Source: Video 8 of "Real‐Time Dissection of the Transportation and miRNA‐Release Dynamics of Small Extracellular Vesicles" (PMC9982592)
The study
The authors label small extracellular vesicles from human oral cancer cells (CAL27) with quantum dots on their membrane, add them to cultured human umbilical vein endothelial cells (HUVECs), and follow single vesicles and their cargo in living cells by spinning-disk confocal microscopy.

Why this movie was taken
Another movie marked acidic endosomes with a pH-dependent dye. Here the lysosomes are marked by a fluorescent protein instead, as a pH-independent check. Green (pseudo-colour) is mCherry-tagged LAMP-1, a lysosome membrane protein; red is quantum dots (QD 705) on the vesicle membrane; blue is Alexa Fluor 405-labelled miR-126, loaded into the vesicles by electroporation. Overlap of red and green looks yellow to orange; all three together look whitish. No acidification inhibitor is mentioned for this movie. It is a single-panel, close-up merged view with a drawn white circle, whose meaning is not stated. No clock or scale bar is visible in the two frames checked; frame interval and scale are not known.

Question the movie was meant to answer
How do the vesicle membrane, miRNA and lysosome signals relate to one another in position and intensity over time?

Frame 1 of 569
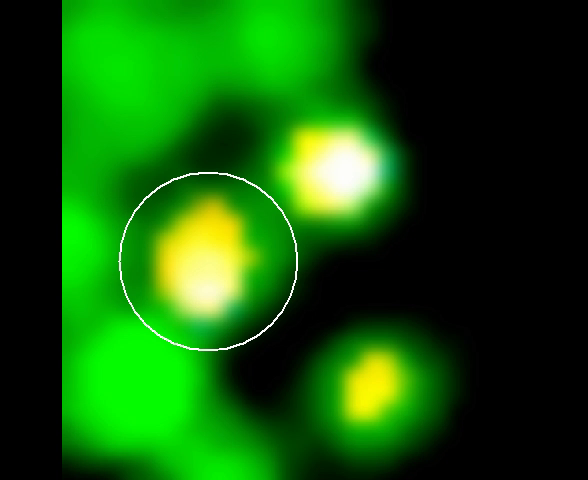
This endothelial cell has already carried tumour-cell vesicles into its late endosomal and lysosomal system. Each of the three quantum-dot signals, which mark vesicle membrane, lies within LAMP-1 signal, while several neighbouring LAMP-1 compartments hold no detectable vesicle label. Endothelial cells generally take up such vesicles by endocytosis. Endosomes then mature and fuse with lysosomes, where acid hydrolases break down membrane and RNA unless the cargo escapes first. LAMP-1 sits in the limiting membrane of these organelles, so it reports their identity whatever their pH, though it also marks late endosomes.

The cargo is unevenly distributed. In the circled compartment, miR-126 label concentrates toward one end of the vesicle-membrane signal and extends slightly past it. The nearest loaded neighbour has strong miR-126 label, also offset to one side, and the third has vesicle membrane but no obvious miR-126. The offset could mean that RNA and membrane have begun to separate, or that several vesicles with different loads share one organelle; blur and channel misalignment could also contribute. The missing miR-126 could reflect poor loading, degradation or release, and the dye itself cannot prove that the RNA is intact. The movie will test whether these three signals stay together, separate or fade.

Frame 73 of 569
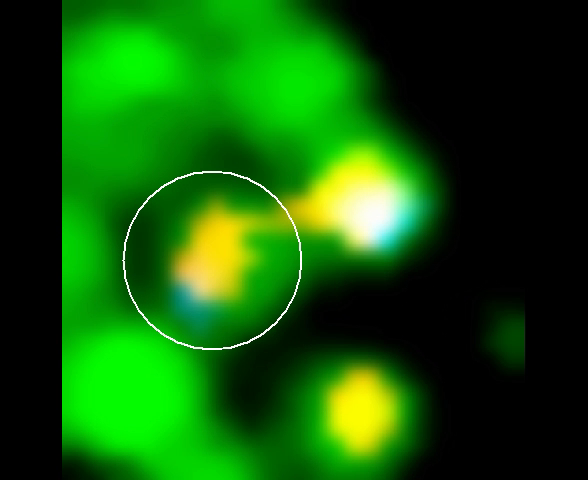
The circled lysosome holds its miR-126 roughly steady through this interval. The label flickers, typically more than twofold between successive frames, but on a regular rhythm of about 2.3 frames that also appears in the vesicle-membrane and LAMP-1 signals, so it probably comes from the imaging and not from RNA leaving and returning. Averaged over the flicker, miR-126 changes little, while the vesicle-membrane signal falls by roughly a quarter and the RNA sits further toward one end of it. The offset points in different directions in the two miR-126-bearing lysosomes, making a fixed channel misalignment unlikely to explain it all. RNA and membrane thus seem to occupy partly separate places, still within or beside LAMP-1 signal. The third lysosome keeps its vesicle membrane without detectable miR-126.

In the final frame, a thin strand of vesicle-membrane signal spans the gap between the circled compartment and its neighbour. Late endosomes and lysosomes are known to exchange some content through transient "kiss-and-run" pores (PMC8186482), but a vesicle in the gap or overlapping blur could look the same in a single frame. The strand carries no obvious miR-126.

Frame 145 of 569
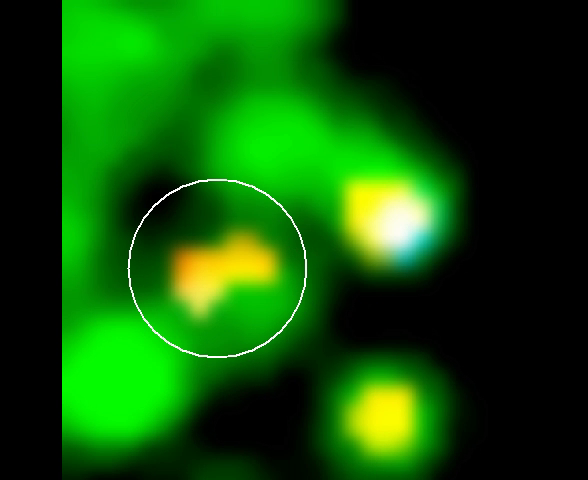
The possible link between the two miR-126-bearing lysosomes is momentary: the strand of vesicle membrane is gone one frame later, nearly re-forms for a single frame soon afterwards, and does not persist as the LAMP-1 signal between them thins to a dark gap. This fits brief contact, a passing vesicle or overlapping blur better than full fusion, and no lasting cargo transfer is evident. The neighbour instead stays beside an unlabelled LAMP-1 compartment, without visibly passing vesicle membrane to it.

In the circled compartment, miR-126 is maintained. The faint trace in the last frame is one trough of the rapid flicker, with strong label in the frames just before and after it, so it shows neither release nor degradation. Over the interval the RNA keeps to one end of the vesicle membrane, and that end swings round by roughly 45 degrees, so RNA and membrane probably occupy a distinct cluster that turns slowly inside the organelle. The vesicle-membrane signal partly recovers, then declines and becomes more irregular. The neighbour's miR-126 has begun a slow decline of about 15%.

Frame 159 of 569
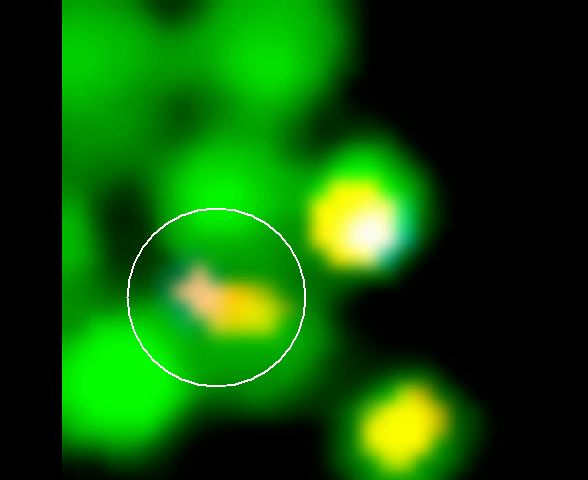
The circled lysosome still holds its miR-126. Averaged over the rapid flicker, the label rises slightly while the vesicle-membrane signal declines, and the dim last frame is again a flicker trough. As the elongated vesicle membrane tilts, its miR-126-rich end swings further around with it, toward the side nearest the bright unlabelled LAMP-1 compartments, so RNA and membrane are probably held in one cluster that turns inside the organelle, rather than drifting apart freely. The membrane becomes a thinner tail on the opposite side, as it would if part of the cluster were turning out of focus.

An unlabelled LAMP-1 compartment changes partners. It moves away from the loaded neighbour, their bright LAMP-1 connection dims, and it comes to lie against the circled lysosome. No vesicle membrane or miR-126 visibly enters it, so this is contact or overlap, not demonstrated fusion. The neighbour keeps its off-centre miR-126, though it continues to fade slowly, and the third lysosome still shows none.

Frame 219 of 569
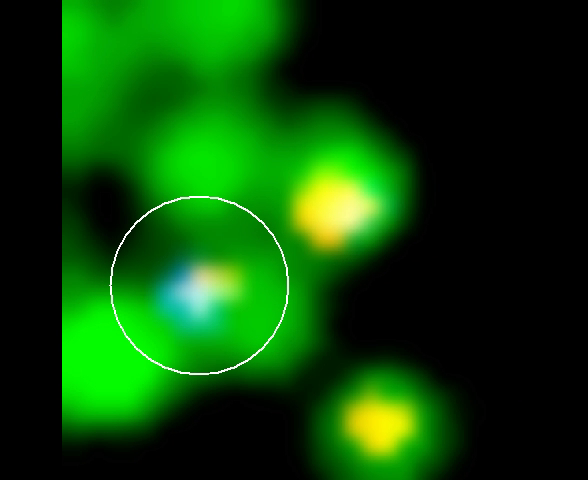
In the circled lysosome, the balance has reversed: miR-126 stays strong, while the vesicle-membrane signal drops to about half of its level at the last note, and to about a quarter of its starting level, so the RNA label now often outshines it. The once elongated vesicle membrane becomes a compact patch almost centred on the RNA. An elongated cluster turning end-on could explain this compact, overlapping stage, with most of the membrane then lying above or below the focal plane. Membrane loss is another possibility. Both labels still lie over substantial LAMP-1 signal, beside a bright unlabelled compartment, with no sign of escape or transfer.

The neighbouring lysosome changes the opposite way: its miR-126 falls by about half, steadily, while its vesicle membrane loses only about a quarter. A uniform detection change or uniform bleaching of the RNA dye therefore cannot explain both organelles. Local reorientation, movement in depth, RNA dispersal or local dye loss could. The third lysosome's vesicle membrane shrinks by about a third within LAMP-1, still without detectable miR-126.

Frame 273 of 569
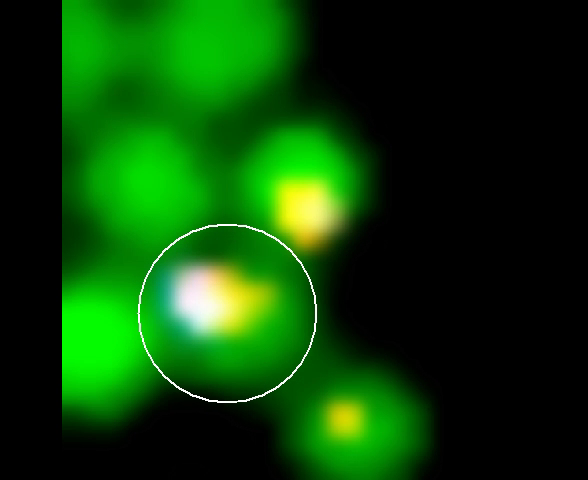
The circled lysosome has kept both cargoes. Its vesicle-membrane signal more than doubles from the remnant in the last note and its miR-126 rises to its highest average so far, so the earlier weakness was not permanent membrane loss. miR-126 stays concentrated on the side facing the bright unlabelled LAMP-1 compartment, while membrane spreads out on the other side. The cluster has probably shifted in depth, and its orientation is steadier than during the earlier turning, perhaps because it is held near the lysosome's edge.

The circled lysosome and its loaded neighbour draw closer, and late in the interval a bridge of vesicle membrane joins them in several frames, with gaps between. No obvious miR-126 lies in it. Repeated kiss-and-run contact is possible, but two nearby blurred patches whose brightness flickers could merge in the same way. While the circled membrane signal rises, the neighbour's falls modestly and its miR-126 drops by more than half. The third lysosome's vesicle membrane also shrinks to a small spot, sometimes undetectable, as its LAMP-1 dims, which fits defocus or local loss. Opposite trends in the three organelles rule out uniform quantum-dot fading, but do not prove transfer.

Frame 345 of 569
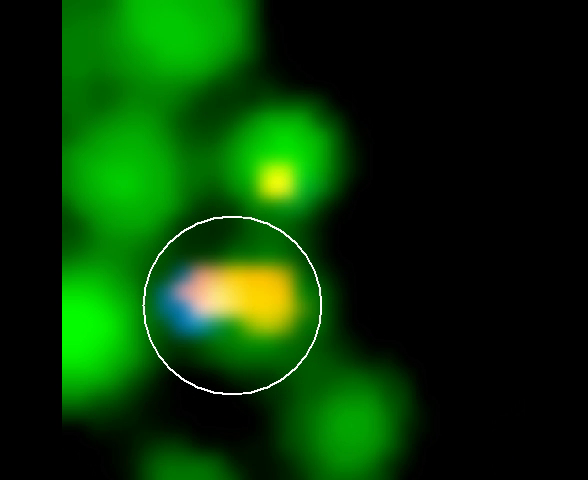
In the circled lysosome, miR-126 and vesicle membrane now separate more clearly than before: the distance between their centres doubles, from about 0.3 to 0.6 of the drawn circle's radius. The RNA stays on the side facing the bright unlabelled compartment, in a zone with little membrane label, while the membrane mass grows on the opposite side and touches it through a small overlap that widens again slightly at the end. The average miR-126 signal falls by roughly a third. The earlier picture of one turning cluster is therefore probably too simple: vesicles with different loads may be shifting past each other, or some RNA may have left its membrane. LAMP-1 around the miR-126 pocket weakens more than around the membrane, placing the RNA toward the organelle's margin, but blur prevents calling this escape.

The third lysosome's vesicle membrane fades into intermittent flickers and is undetectable in most of the last frames, while dim LAMP-1 persists. Its LAMP-1 also weakens, so defocus competes with membrane loss. The neighbour keeps a smaller vesicle-membrane patch and only weak miR-126. Its link to the circled lysosome appears once more at the start, then is not seen.

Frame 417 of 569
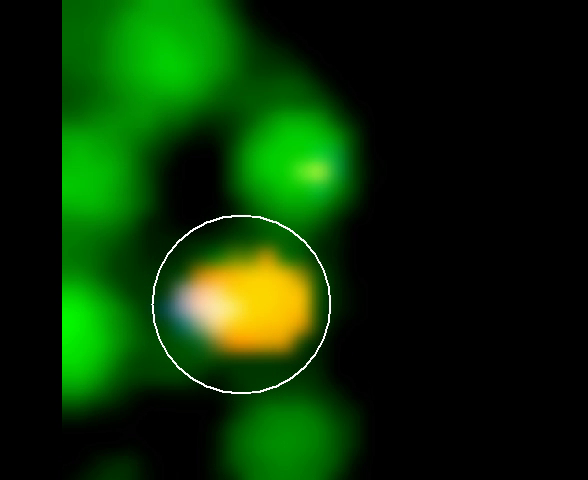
The two loaded lysosomes make further brief apparent contacts. A strand of vesicle membrane joins them in a few isolated frames through the middle of the interval, disappearing in the frames between, with no obvious miR-126 in it. Recurrence is compatible with repeated kiss-and-run contact, but also with closely apposed patches that merge by blur when both flicker bright. Net transfer is unproven: the circled lysosome's membrane signal grows by about 40% and was already growing before these links, while the neighbour's declines irregularly by about a third. The dim spot in the neighbour at the last frame is a single-frame trough, and its miR-126 is now nearly undetectable on average.

In the circled lysosome, miR-126 first overlaps the membrane broadly, then loses more than half of its average signal and lies mostly beyond the membrane, and by the end has partly returned and overlaps it again. This slower dip, unlike the rapid flicker, lasts through many frames. The loss was not permanent release; the RNA-rich pocket probably moves in depth, and since other LAMP-1 compartments also dim, a focus shift may contribute.

The third lysosome's vesicle membrane returns in scattered frames, most regularly around the middle, then is absent to the end.

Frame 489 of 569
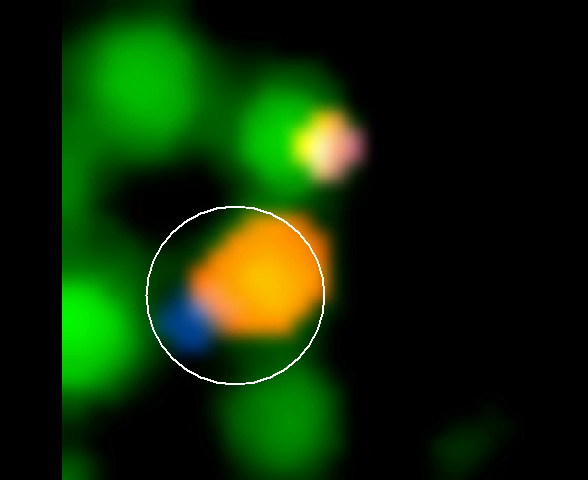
In the circled lysosome, miR-126 declines unevenly while vesicle membrane keeps growing. Averaged over the flicker, miR-126 dips, partly recovers, then falls to about half of its level at the last note, and its centre moves further from that of the membrane, from about 0.5 to 0.75 of the drawn circle's radius. Part of this comes from the membrane patch itself, which now exceeds its starting size and extends the opposite way, toward the neighbour. The RNA keeps to the same end, still overlapping the membrane edge in most frames, so a distinct pocket or differently loaded vesicle remains likelier than freely spreading RNA. LAMP-1 around that pocket becomes weak, which would fit escape, but an out-of-focus organelle edge could look the same. LAMP-1 over the circled organelle also weakens slightly while neighbouring compartments hold steady, so a local focus shift is plausible.

The neighbour's vesicle membrane rebuilds, and its miR-126, almost undetectable for many frames, returns at the outer margin to about a fifth of its starting level. Its earlier dimming was therefore not lasting loss, and no strand suggests delivery from the circled lysosome. The third lysosome shows only faint specks of vesicle membrane in isolated frames.

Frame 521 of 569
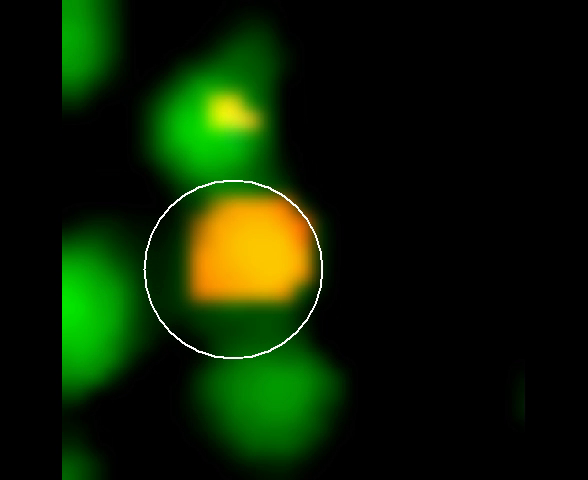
In the circled lysosome, miR-126 fades away while vesicle membrane remains large and bright. The RNA label still flickers on at the same end, beside the membrane and where LAMP-1 is weak, but its peaks shrink until it is undetectable in most of the last frames. Because a weak signal flickers below detection before it is lost, the empty last frame alone does not mark a release event; degradation, release, bleaching or movement out of focus could all produce this decline. The membrane signal has stopped growing, so RNA and membrane labels now follow different courses.

The neighbour's recovered miR-126 fades over the same interval, lagging slightly and staying toward the outer side of its membrane patch. The shared timing leaves room for bleaching or a common focus change, although the two organelles' earlier histories differed. Its membrane patch shrinks somewhat and sits a little further inside its LAMP-1 signal. Early in the interval, a strand of vesicle membrane again joins the two lysosomes for a single frame, without obvious miR-126 in it; LAMP-1 signal still connects them later. The third lysosome still shows no vesicle membrane.

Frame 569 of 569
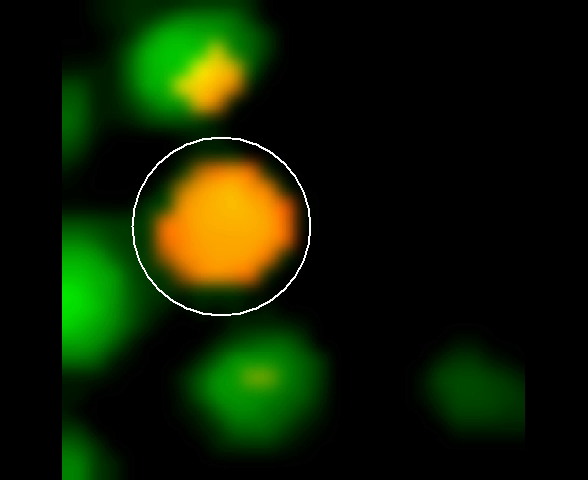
The two lysosomes end the movie with vesicle membrane but no detectable miR-126. In the circled lysosome, faint RNA label flickers on in isolated frames at its usual end, just beside the membrane and where LAMP-1 is weak, then is absent through the last ten frames. The neighbour's last faint label goes earlier. The circled membrane signal stays large and becomes rounder, while the neighbour keeps a sizeable patch at its LAMP-1 margin; the LAMP-1 link between them opens into a gap, with no strand crossing.

Membrane thus outlasts RNA label here, as expected if RNA is degraded or released first. But Alexa dyes can bleach much faster than quantum dots (shown for Alexa 594 in PMC2693426), quantum dots can persist after their membrane is digested, and earlier recoveries make defocus possible. In the companion movie of hydroxychloroquine-treated cells, RNA label dims to about a third but remains visible in several lysosomes after 941 frames. This favours acid-dependent loss here, though different loading, illumination or display could also account for it. Only the separation of the two signals is well supported; cytosolic escape is not.

A faint membrane spot reappears in the last frame in what is probably the third lysosome, too briefly to show recovery.

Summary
The endothelial cell has already delivered tumour-cell vesicles to LAMP-1-bearing late endosomes or lysosomes by frame 1, where vesicle membrane and miR-126 overlap but are offset in two organelles. A third carries membrane without detectable miR-126. Lysosomes are known to digest such cargo and trade it through brief fusions; uptake, digestion and release are not directly seen here.

A regular flicker with a period of about 2.3 frames runs through all three labels and is probably instrumental; only slower changes are read as biology. Up to frame 159 the circled cluster turns slowly while miR-126 holds steady. Its membrane signal falls to about a quarter by frames 200 to 219, recovers by 273, and exceeds its starting level by 489. miR-126 peaks near frame 273, separates from the membrane by 300, dips near 400, partly returns, then fades from about 480 and is last seen at 559. The neighbour's miR-126 fades on its own schedule to almost nothing by 400, returns weakly between about 460 and 520, and is lost. Membrane strands link the two organelles for single frames or a few frames (73, 258 to 274, 369 to 397, 492), without proven transfer. Real time is unknown.

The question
The movie answers this partly. In the circled organelle, membrane and miR-126 begin overlapped and offset within LAMP-1 signal, almost coincide near frame 200, then move apart: their centres are about 0.6 of the drawn circle's radius apart at 300 and 0.75 at 489. Partial overlap returns in between. Their intensities do not change together: miR-126 falls to nothing while membrane grows about fivefold from its minimum. LAMP-1 around the miR-126 pocket weakens by more than half. The pH-independent marker therefore supports separation of RNA and membrane labels in or beside lysosomes. It does not show whether miR-126 escaped, was degraded, bleached or left focus, and no label visibly spreads into the cytosol. Under hydroxychloroquine, in the companion movie, RNA label dims but persists, as acid-dependent loss would predict, though the conditions may differ.

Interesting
1. The miR-126 pocket comes to lie where LAMP-1 is weak (frames 273 to 521). Much of the LAMP-1 dimming is shared by other compartments, especially before frame 400, so bleaching or focus drift contributes; the circled organelle loses only modestly more afterwards. A pocket leaving through a damaged membrane or lying at an out-of-focus edge could explain the rest. Confidence is moderate in the position, low in its cause. Galectin recruitment imaged in 3D would test for damage.

2. The circled vesicle-membrane signal grows from about frame 220 to 489 and becomes rounder by 569, while the neighbour's and the third's fall overall. Transfer through repeated contacts, further vesicle delivery, quantum-dot clustering after digestion or tilt through the focal plane could explain this. Confidence is high in the enlargement, low in its cause. Calibrated 3D intensity, with one organelle's vesicles labelled separately, would test transfer.

3. miR-126 keeps to one end of the circled membrane from about frame 240 until it disappears, although the neighbour's fades on a different schedule. This suggests a distinct RNA-rich pocket or a differently loaded vesicle. Confidence is moderate in the pattern, low in the structure. Correlative electron microscopy could identify it, and a bleach-resistant RNA label would test whether the final loss is real.

